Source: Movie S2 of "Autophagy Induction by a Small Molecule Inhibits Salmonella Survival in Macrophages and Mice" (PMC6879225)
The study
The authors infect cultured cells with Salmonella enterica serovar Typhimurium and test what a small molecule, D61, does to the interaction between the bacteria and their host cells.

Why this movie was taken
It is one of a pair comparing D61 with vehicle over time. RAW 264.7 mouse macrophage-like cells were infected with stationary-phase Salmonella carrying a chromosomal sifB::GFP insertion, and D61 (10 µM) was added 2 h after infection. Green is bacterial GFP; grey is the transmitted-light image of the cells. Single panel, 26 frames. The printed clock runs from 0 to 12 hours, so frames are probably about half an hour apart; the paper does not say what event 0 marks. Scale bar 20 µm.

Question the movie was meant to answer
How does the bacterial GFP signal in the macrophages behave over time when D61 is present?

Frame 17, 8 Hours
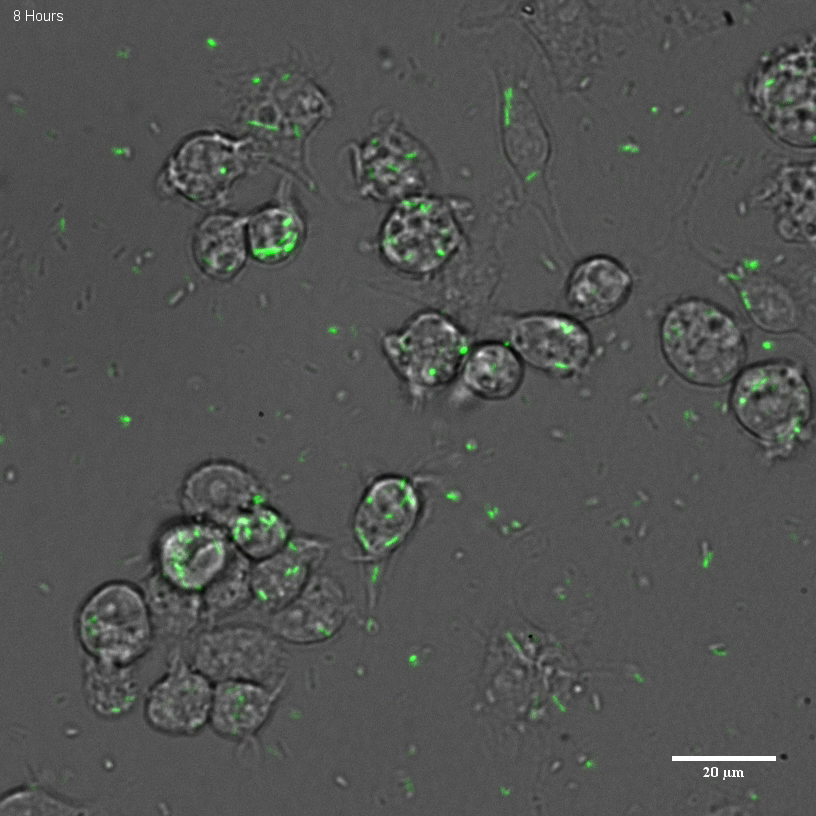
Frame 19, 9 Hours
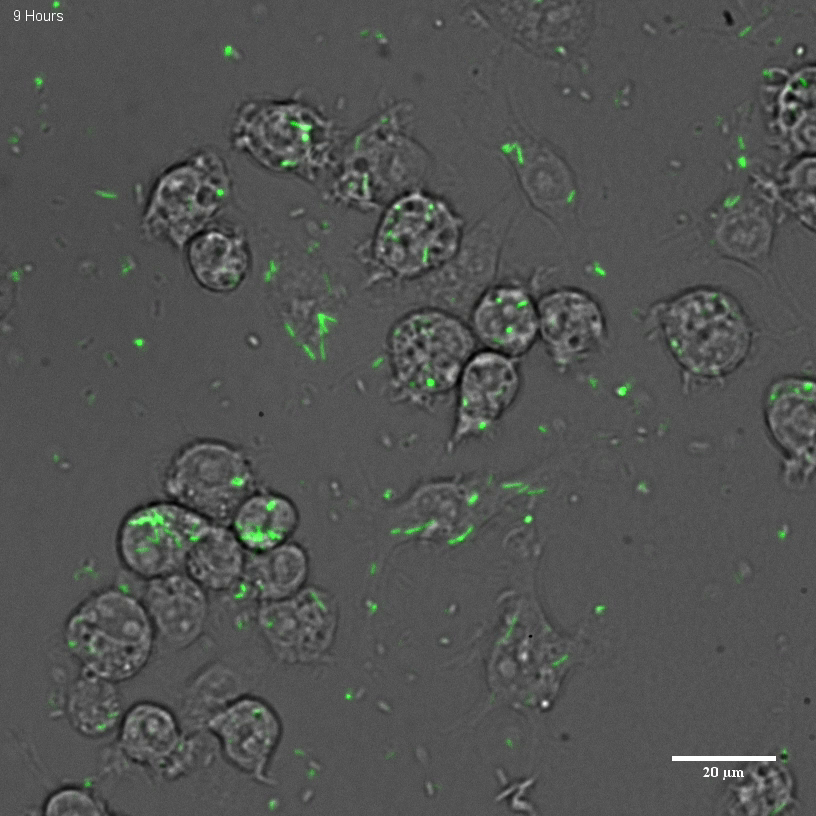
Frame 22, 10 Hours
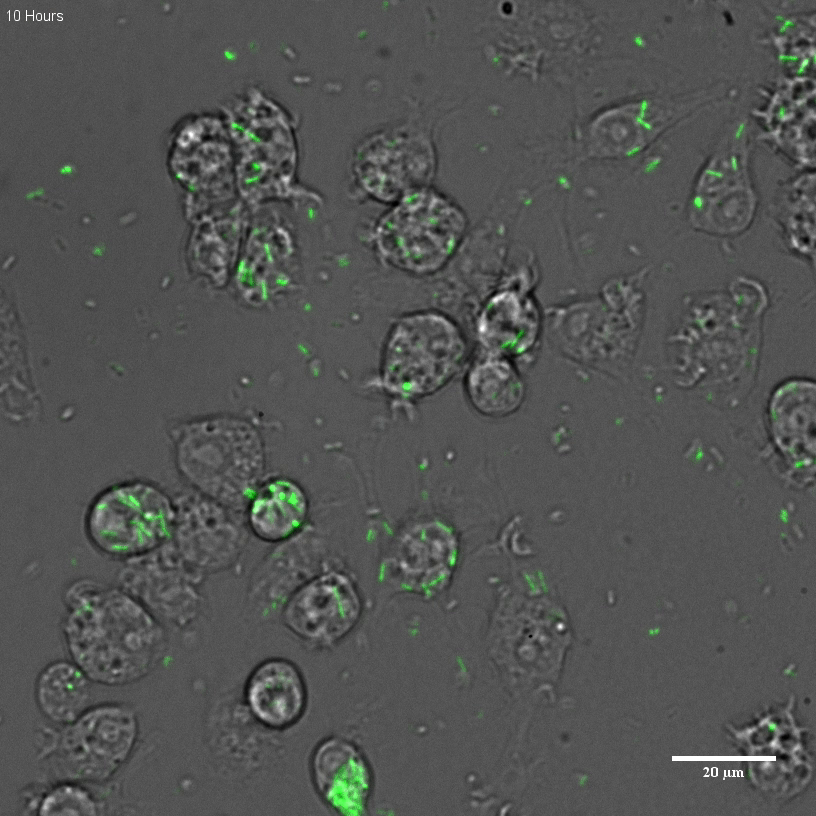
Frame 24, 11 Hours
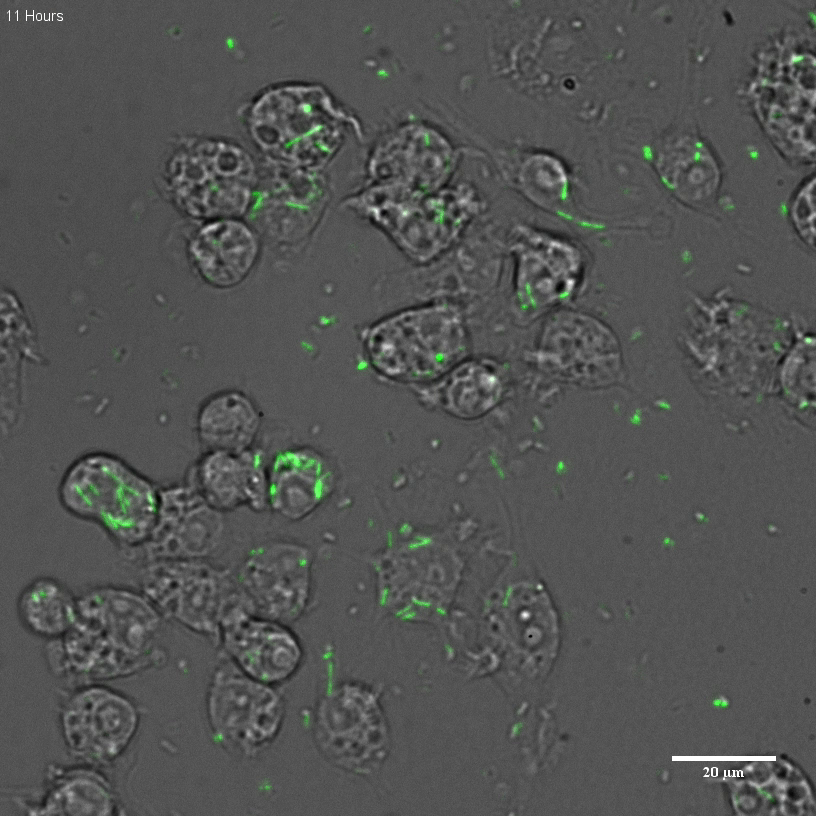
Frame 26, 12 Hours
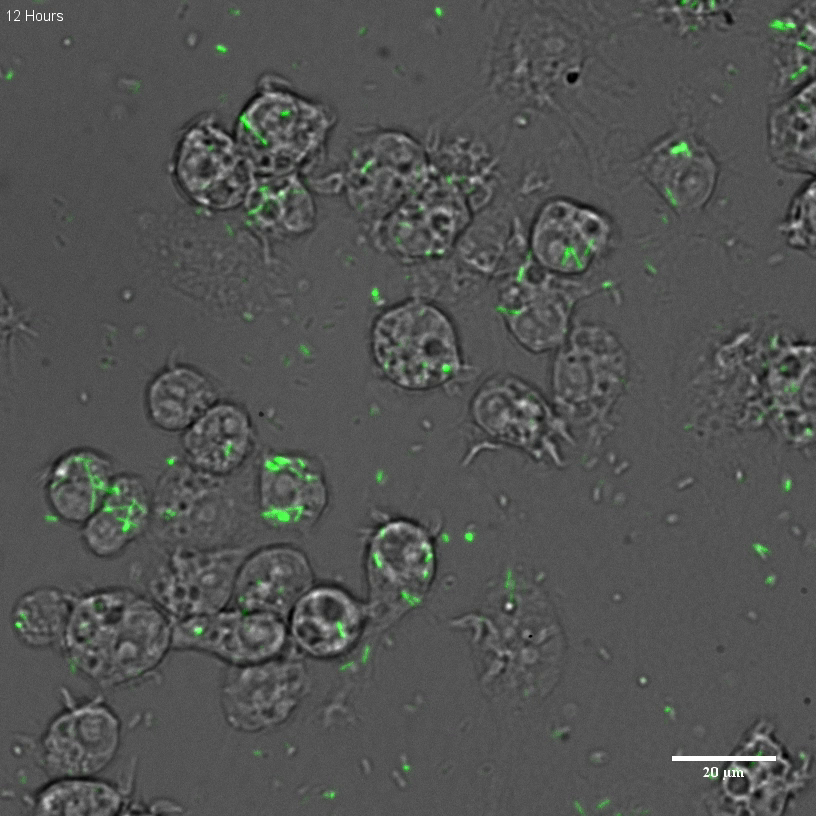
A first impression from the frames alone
One compact GFP-bright body persists for hours in a host whose other Salmonella signal has faded to specks. Most GFP in this host is reduced to faint specks by about 7-8 h, yet one or occasionally two compact bright spots stay visible near the cell margin in nearly every later frame. Neighbouring bacteria in one macrophage therefore seem to meet different fates. The spot could be a surviving non-growing bacterium in a protected vacuole, a rounded or damaged cell that keeps its stable GFP, or GFP-containing material gathered in a lysosome. An intact bacterium would bear directly on whether restriction with D61 leaves persisters. Continuity of the same spot is inferred from half-hour frames.

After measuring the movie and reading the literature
One bright bacterial body outlasts its fading neighbours
In one macrophage, probably drug-treated, most of the glowing Salmonella signal fades within hours, but one compact spot about the size and brightness of a single bacterium stays almost unchanged for at least four hours; the movie cannot show whether it is alive.

This is one host in one movie, and whether the body is alive, inside a vacuole or able to regrow cannot be tested here.

Salmonella inside a macrophage need not share one fate. The lowest host of the central group holds many bright rods at 2-5 h on the clock. Its GFP falls from about 70,000 to about 20,000 units between frames 9 and 15 (early outlines overlap neighbours), then levels off at 16,000-20,000 while the cell enlarges and shows many vacuoles.

What remains is uneven. In 9 of 9 frames (18-26) exactly one bright compact body lies in the host, carrying 55-72% of its GFP beside dim specks. Over frames 17-26 its aperture brightness varies by 11% with no downward trend. Other cell-textured discs of that size hold such a body in 0-6% of placements. It is the only one of roughly 25 hosts with so bright a body in 3 of 3 sampled frames. Identity across half-hour gaps is inferred: steps reach 7.4 µm, the automatic linker broke the track in two, and frames 15-16 show two bodies, one of which lies at a neighbour's contact in frame 17.

The plainest reading is one bacterium that neither divides nor loses GFP. Its brightness is within the early range and matches a GFP-bright object outside the hosts that stays steady. That control means that lasting GFP does not show a protected niche or viability. The body is rounder than the control (1.24 against 1.51), so a rounded, end-on or damaged cell, two touching cells, or a GFP remnant remain possible. No z stack excludes a bacterium on the surface.

It is not specific to D61: in presumed-vehicle Movie S1, a granular ballooned host keeps a dimmer, less round spot through frames 18-25.

The paper reports population results: flat total GFP with D61 (Fig. 1E), small residual specks (Fig. 1B) and about 4% of control CFU (Fig. 1F). It notes that the fate of single bacteria under autophagy is unclear. Non-growing Salmonella in macrophages are already known (PMC4942678).

Verdict: the observation holds and uneven GFP loss within one host is seen; the cause and any persister reading are untested. It is a modest new case of a known kind.

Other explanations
1. GFP-containing remnant gathered in a lysosome, about 0.15. For: round shape, vacuolated host, D61-driven acidification of autophagosomes in the paper (Fig. 4D). Against: the paper's tandem sensor relies on GFP being quenched by acid, and brightness does not fall. The GFP variants may differ, so this is not decisive.
2. Bacterium stuck to the outside of the host, about 0.1. For: many GFP-bright bacteria lie outside cells; no z stack was available; the body sits at 0.50-0.82 of the host radius. Against: it is inside the outline in frames 18-26 and keeps with the host. Not excluded.
3. Different bacteria passing through focus, about 0.08. For: steps up to 7.4 µm. Against: exactly one in 9 of 9 frames with near-constant brightness, null 0-6% per frame.
4. Display artefact, about 0.02. Clipping caps the peaks but does not create the body.
Viable persister in the strict sense (tolerant, able to regrow): a subset of the best explanation, about 0.15; no evidence of viability or regrowth.

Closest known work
Nearest: PMC4942678 (passages opened). After uptake by macrophages a significant proportion of Salmonella stops growing, stays metabolically active and survives antibiotics. Same: a non-growing bacterium in a macrophage. Differs: that line of work uses fluorescence dilution and antibiotic survival; this is one GFP body without either. Left as new: only the single-host time course, in a probably D61-treated cell.
PMC8115778 (passages opened): dormant, viable Salmonella in epithelial cells; other host and reporter.
PMC9223311 (passages opened): same sifB::gfp RAW assay with D66, population GFP and CFU; the word searches returned no time-lapse or intracellular-persister result.
PMC3427505 (passages opened): bacteria can stay attached to the macrophage surface, which bears on rival 2.
PMC11882453 and PMC5959882 (search openings only): persisters and antibiotic clearance; persister toxins in macrophages.

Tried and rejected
Chance passers-by: opposed by the placement null and by one body in 9 of 9 frames. Bleaching or display drift: opposed by the stable outside object and frame statistics. D61 specificity: came out against, since a dimmer case exists in Movie S1.
Measurements against or limiting: the linker found no chain of four or more in Movie S1, because that spot is below its brightness window, and it split this host's own body into frames 15-20 and 23-26. Another chain in the large cluster of Movie S2 (frames 15-21, CV 0.19) runs between crowded, infected cells and is not a clean repeat. About 61% of isolated bright objects have a fitted aspect below 1.3, so roundness in a single frame is not distinctive. Tracing the body before frame 15 was not secure.

